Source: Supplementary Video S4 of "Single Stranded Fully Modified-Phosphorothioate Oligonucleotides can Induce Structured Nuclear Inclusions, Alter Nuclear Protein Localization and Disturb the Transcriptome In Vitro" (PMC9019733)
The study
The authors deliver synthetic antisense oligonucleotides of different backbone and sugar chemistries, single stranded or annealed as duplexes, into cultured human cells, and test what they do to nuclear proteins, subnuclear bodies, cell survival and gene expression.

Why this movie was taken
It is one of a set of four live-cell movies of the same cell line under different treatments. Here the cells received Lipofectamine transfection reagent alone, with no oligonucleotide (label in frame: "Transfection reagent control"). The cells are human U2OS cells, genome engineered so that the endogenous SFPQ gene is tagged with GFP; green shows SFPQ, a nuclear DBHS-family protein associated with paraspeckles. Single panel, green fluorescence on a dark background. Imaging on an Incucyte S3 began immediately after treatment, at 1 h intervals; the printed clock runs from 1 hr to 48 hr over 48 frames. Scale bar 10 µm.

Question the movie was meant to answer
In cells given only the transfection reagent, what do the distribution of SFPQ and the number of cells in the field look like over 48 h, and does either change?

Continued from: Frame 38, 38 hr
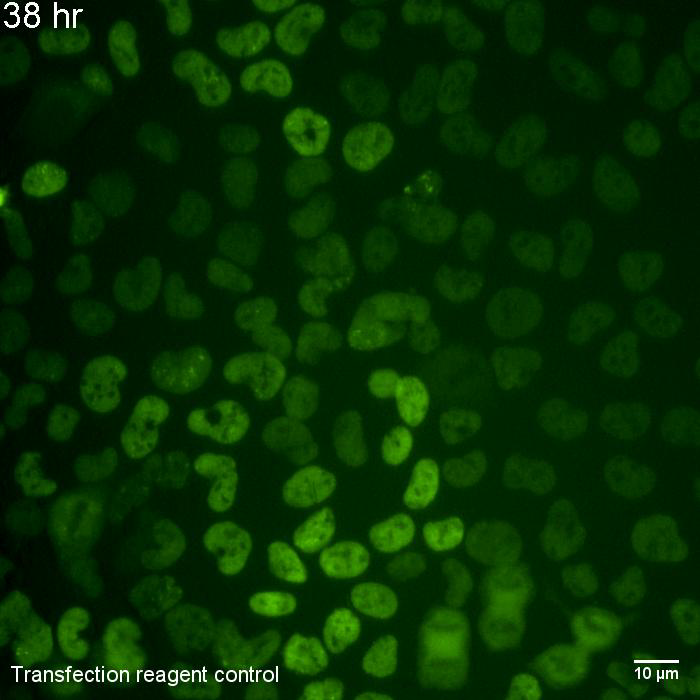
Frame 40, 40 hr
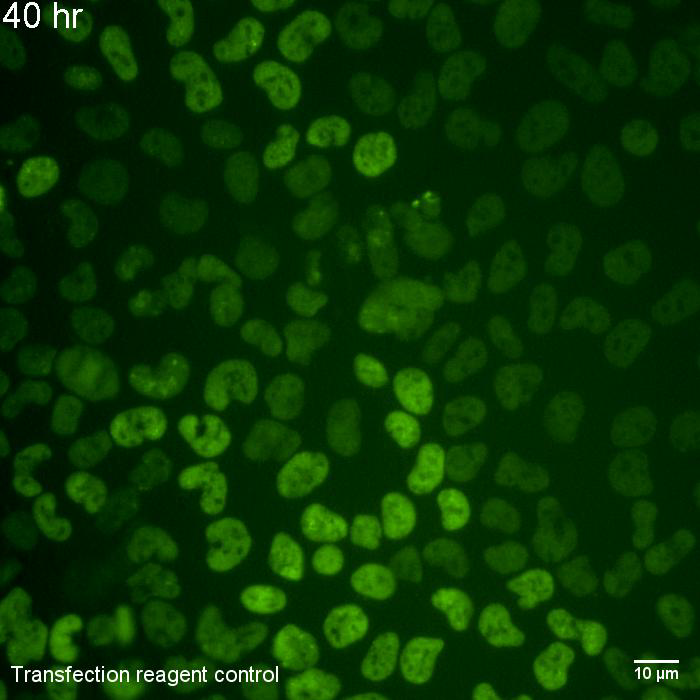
The mitotic cells finish and more follow. By 39 hr the three lower-right anaphase cells have become six nuclei with SFPQ re-imported and dark nucleolar holes reappearing. Several are still notched, curved or two-lobed at 40 hr, so recovery of SFPQ and nucleoli does not depend on a smooth nuclear outline; incomplete decondensation or uneven envelope reassembly could leave them misshapen.

One bright lower-centre cell shows a whole division in two hours: an ordinary nucleus at 38 hr, a rounded cell filled with SFPQ and crossed by a dark metaphase plate at 39 hr, and two compact nuclei at 40 hr. Its rounding seems to press on its crowded neighbours, whose nuclei flatten against it and then relax, so those shape changes need not mean damage.

The bright upper-centre cell and at least five others also yield pairs. At left, a nucleus intact at 39 hr becomes a large banded body at 40 hr, probably in anaphase.

The giant cell's folded lower nucleus looks broader, most likely because a dim neighbouring nucleus, separate at 38 and 39 hr, has slid against it. Elsewhere interphase SFPQ stays diffuse, and no death is clear.

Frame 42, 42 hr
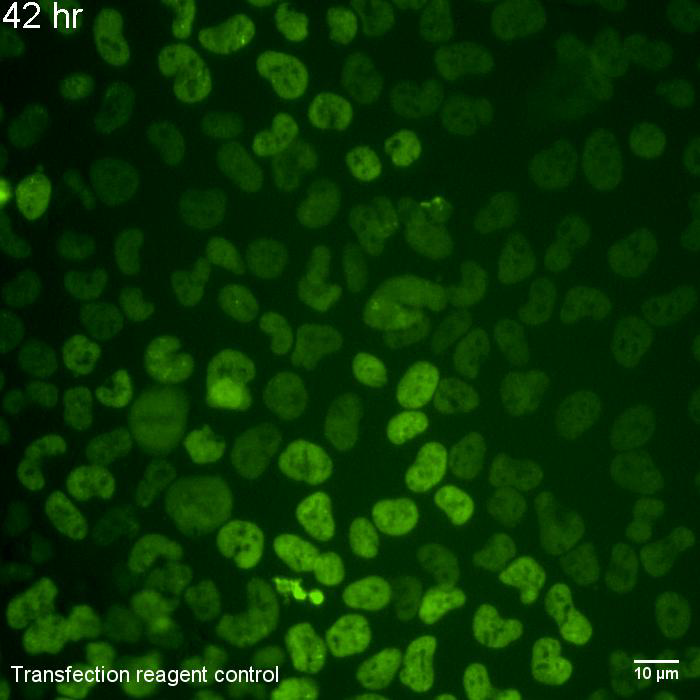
One cell dies while the others around it keep dividing. A smooth, oval lower-centre nucleus contracts into a very bright, ragged mass by 41 hr and breaks into irregular pieces and a round bead by 42 hr. This looks like apoptotic condensation and fragmentation, with the same SFPQ packed into less volume. It is the clearest death so far, and its neighbours stay healthy, so it does not suggest general toxicity.

The banded left cell has two nuclei by 41 hr, confirming anaphase. Two bright cells, one upper-centre and one left of centre with a notched nucleus, show patchy SFPQ in a faint haze at 41 hr, probably as the envelope breaks down, and each gives two daughters by 42 hr. A bright top-edge nucleus also becomes two. Two left-centre nuclei become large, SFPQ-filled rounded cells at 42 hr; one has a metaphase-like band.

The giant cell's lower nucleus keeps its deep fold, with the dim neighbour visible beneath it, and shows no mitotic entry. Other interphase SFPQ stays diffuse.

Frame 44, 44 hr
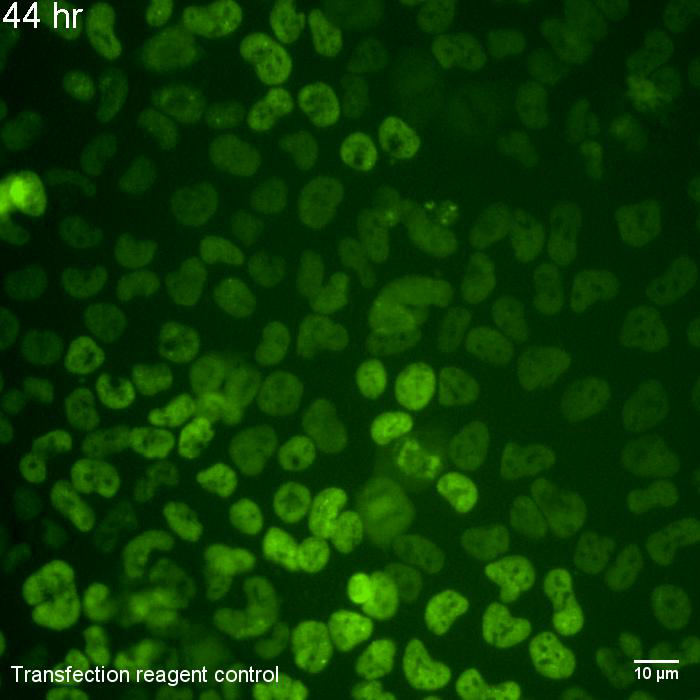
The cells continue to enter and finish mitosis despite crowding. Both SFPQ-filled rounded cells left of centre have become nuclear pairs by 43 hr. A bright lower-centre nucleus with nucleolar holes at 42 hr gives two smooth, hazy bodies within an hour, and by 44 hr these are sharp nuclei with holes again, consistent with SFPQ re-import and nucleolar re-formation. The left nucleus that carried the central cluster becomes a dim haze at 43 hr, and smooth nuclei without obvious foci lie there at 44 hr; they are probably its daughters, so its SFPQ foci may have dispersed at mitosis.

Two bright lower-centre neighbours start the sequence at 44 hr. One shows patchy SFPQ within a faint halo, probably during envelope breakdown. The other is a large rounded cell with paired dark bands, most likely in early anaphase. A bright upper-left nucleus also broadens and dims, probably as it enters mitosis.

The apoptotic fragments are gone by 43 hr. A compact, smooth body nearby then shrinks and brightens against a nucleus; it could be a rounded remnant or another dying cell. An intensely bright, blurred round body at the left edge is also probably dying or detached, since mitotic cells here dim instead. The granules above the giant cell are foci in its own small upper fragments. Most interphase nuclei remain intact, so any losses are isolated.

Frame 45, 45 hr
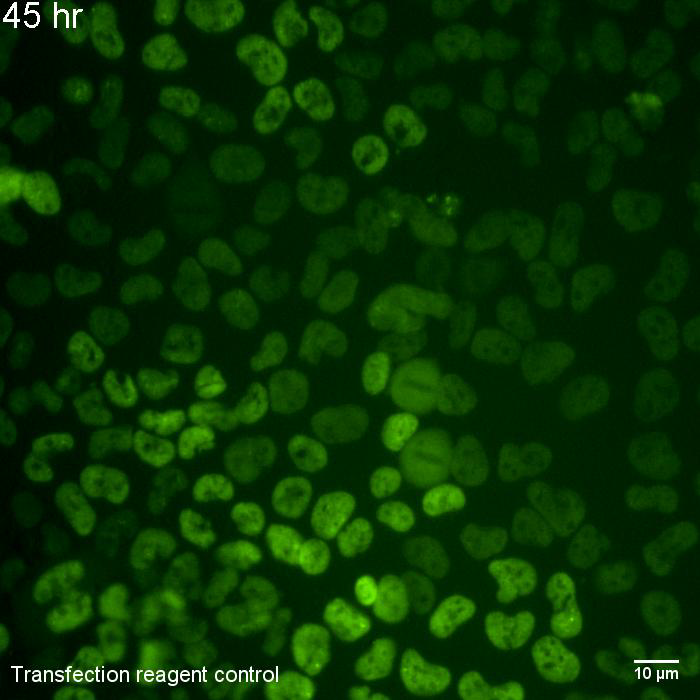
Cells in the lower centre move through mitosis quickly, even in this crowded field. The patchy nucleus with a halo is now a rounded cell filled with SFPQ and crossed by a single dark band, supporting envelope breakdown followed by chromosome alignment at a metaphase plate. Just above it, a smooth nucleus lacking clear nucleolar holes at 44 hr has reached the same stage, so SFPQ release and alignment take under an hour. The neighbour with paired bands has become two compact nuclei with SFPQ re-imported, confirming anaphase.

Dimmer cells follow: one at upper left forms a plate, two faint hazes at upper centre give way to small nuclei, probably daughters, and a nucleus right of the giant cell fades into a haze, probably entering mitosis.

The broad upper-left nucleus is again crisp and single, with nucleolar holes, so my mitotic-entry reading was probably wrong. The compact bright body persists, still a possible dying cell. Interphase SFPQ stays diffuse.

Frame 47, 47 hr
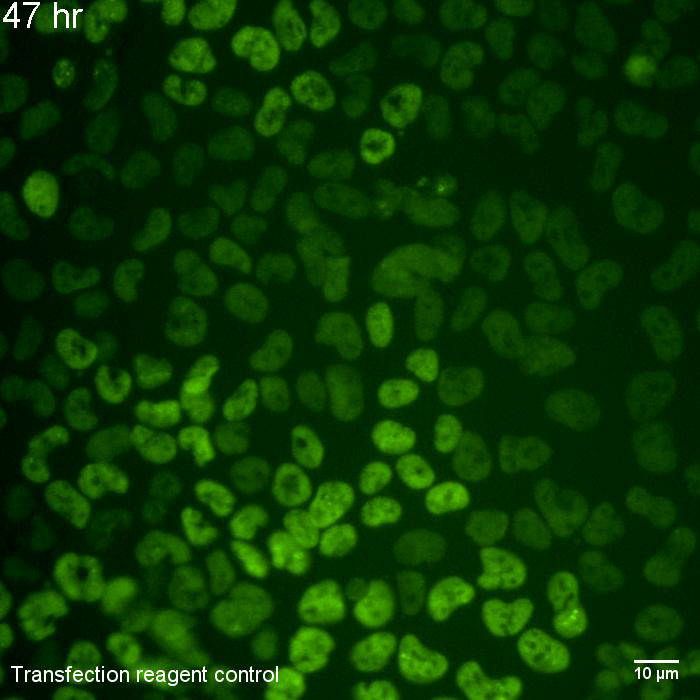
The cells complete their divisions with the usual SFPQ cycle, even this late and in this crowded field. Both lower-centre metaphase cells have become daughter pairs by 46 hr, with SFPQ already re-imported and a dark nucleolar hole in some daughters, so chromosome separation, import and the start of nucleolar re-formation fit within about an hour. The upper-left plate cell also yields two nuclei. A dim, smooth nucleus left of centre gives way to faint haze at 46 hr, and two nuclei lie there at 47 hr, probably its daughters.

The compact bright body rounds at 46 hr, then only a small, dim body lies there at 47 hr. That favours a dying cell that has leaked its SFPQ or detached. The bright left-edge body has gone by 47 hr, leaving its neighbour intact. At upper right a ragged, granular body at 45 hr becomes a bright, compact sphere by 47 hr, possibly another dying cell.

A small speckled upper-left nucleus smears into a zigzag of granules at 46 hr but is whole again at 47 hr, so it probably moved during exposure instead of fragmenting. Close to 200 nuclei are now visible, and most keep diffuse SFPQ without large aggregates, so losses remain minor.

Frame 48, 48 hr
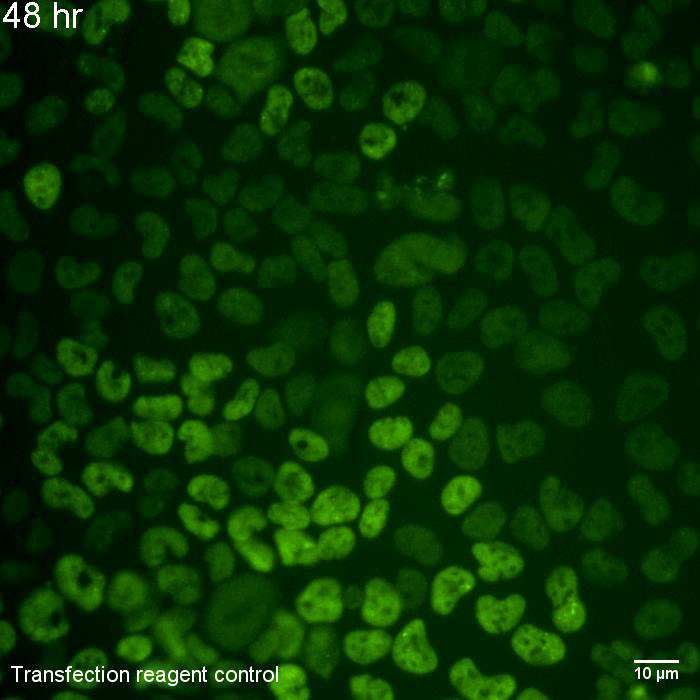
Several cells enter mitosis together in this last hour, so proliferation under lipid carrier alone is still going at 48 hr. Two bright upper-left nuclei and a large lower one give way to broad, rounded, dimmer bodies evenly filled with SFPQ, as expected when the envelope breaks down and the same protein spreads through the whole cell. The lower one has a faint central band, possibly a forming metaphase plate. A dim nucleus near the centre and another at upper right fade into wide hazes, probably the same step in low-expressing cells.

The small speckled upper-left nucleus is still whole and now smoother, which supports its survival. The compact bright sphere at upper right persists, so death or detachment there is still only likely.

Over 48 h nuclei rose from 50 to 60 to about 200, a little over threefold, helped or offset by migration. SFPQ left nuclei mainly at mitosis and returned afterward; interphase cells kept it diffuse with small foci, and deaths stayed isolated. Lipid alone therefore shows no lasting SFPQ redistribution or obvious toxicity.

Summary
SFPQ, GFP-tagged at its own locus, is a nuclear RNA- and DNA-binding protein, known from other work to join NEAT1 in paraspeckles. Throughout the movie, interphase cells hold it in the nucleoplasm, away from presumed nucleoli, with occasional small foci. Mitosis is the main event that moves it. When the envelope breaks down, SFPQ fills the cell and is largely excluded from presumed chromosomes; it then returns to the daughter nuclei, probably by import. The sequence takes about one to two hours, shown clearly at 4–6, 23–25 and 38–40 hr. Nuclei rise from 50–60 at 1 hr to about 110–120 at 28 hr and about 200 at 48 hr, roughly one doubling every 27 h, with divisions continuing to the end. A giant cell leaves mitosis abnormally at 9–10 hr, and its multilobed nuclear remnants persist. Isolated cells appear to die, most clearly at 41–43 hr, while their neighbours survive.

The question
SFPQ's distribution shows no lasting population-wide change: the 1, 18, 32, 40 and 48 hr frames all show mostly diffuse nuclear protein without widespread large aggregates. Temporary release accompanies mitosis, and unusual clusters stay confined to a few nuclei. Cell number does change, rising a little over threefold, and repeated visible divisions show that proliferation contributes. In the companion movie with 2'-O-methyl phosphorothioate oligonucleotide, the same count rises only about 1.3-fold and bright clumps are common, so such effects would have been recognisable here. The movie answers the descriptive question clearly, although overlap, dim nuclei and migration make counts approximate. It only partly shows that the reagent is harmless: without untreated cells here, mild slowing, extra mitotic errors or slight SFPQ changes would be missed. Small foci cannot be called paraspeckles without a NEAT1 marker.

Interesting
1. The giant cell survives failed segregation for some 38 h, and clustered SFPQ foci develop in both its large folded nucleus and its small upper fragments. They could mark damaged DNA, ruptured micronuclei or altered NEAT1 bodies. I am confident of the abnormal exit, but not of the foci's identity. Label chromosomes and spindles live, then stain for γH2AX, lamins and NEAT1 RNA.

2. SFPQ brightness differs strongly between cells and passes to daughters, leaving bright neighbours clustered by 40–48 hr. Allele number or stable expression differences could explain this. Short-term inheritance is fairly certain; the cause is not. Sort bright and dim cells, count tagged alleles and measure total SFPQ.

3. Curved, notched and ring-like nuclei are commoner from 32 hr than at 1 hr, particularly among bright lower-left cells. Markedly indented outlines go from about 5% to about 30%, although touching nuclei inflate the later figure, and a similar rise occurs in the companion phosphodiester DNA movie. Crowding, imperfect nuclear reassembly, a lineage trait or the lipid could contribute. I am moderately confident of the trend. Compare untreated cells across seeding densities, tracking lineages with lamin and DNA markers.

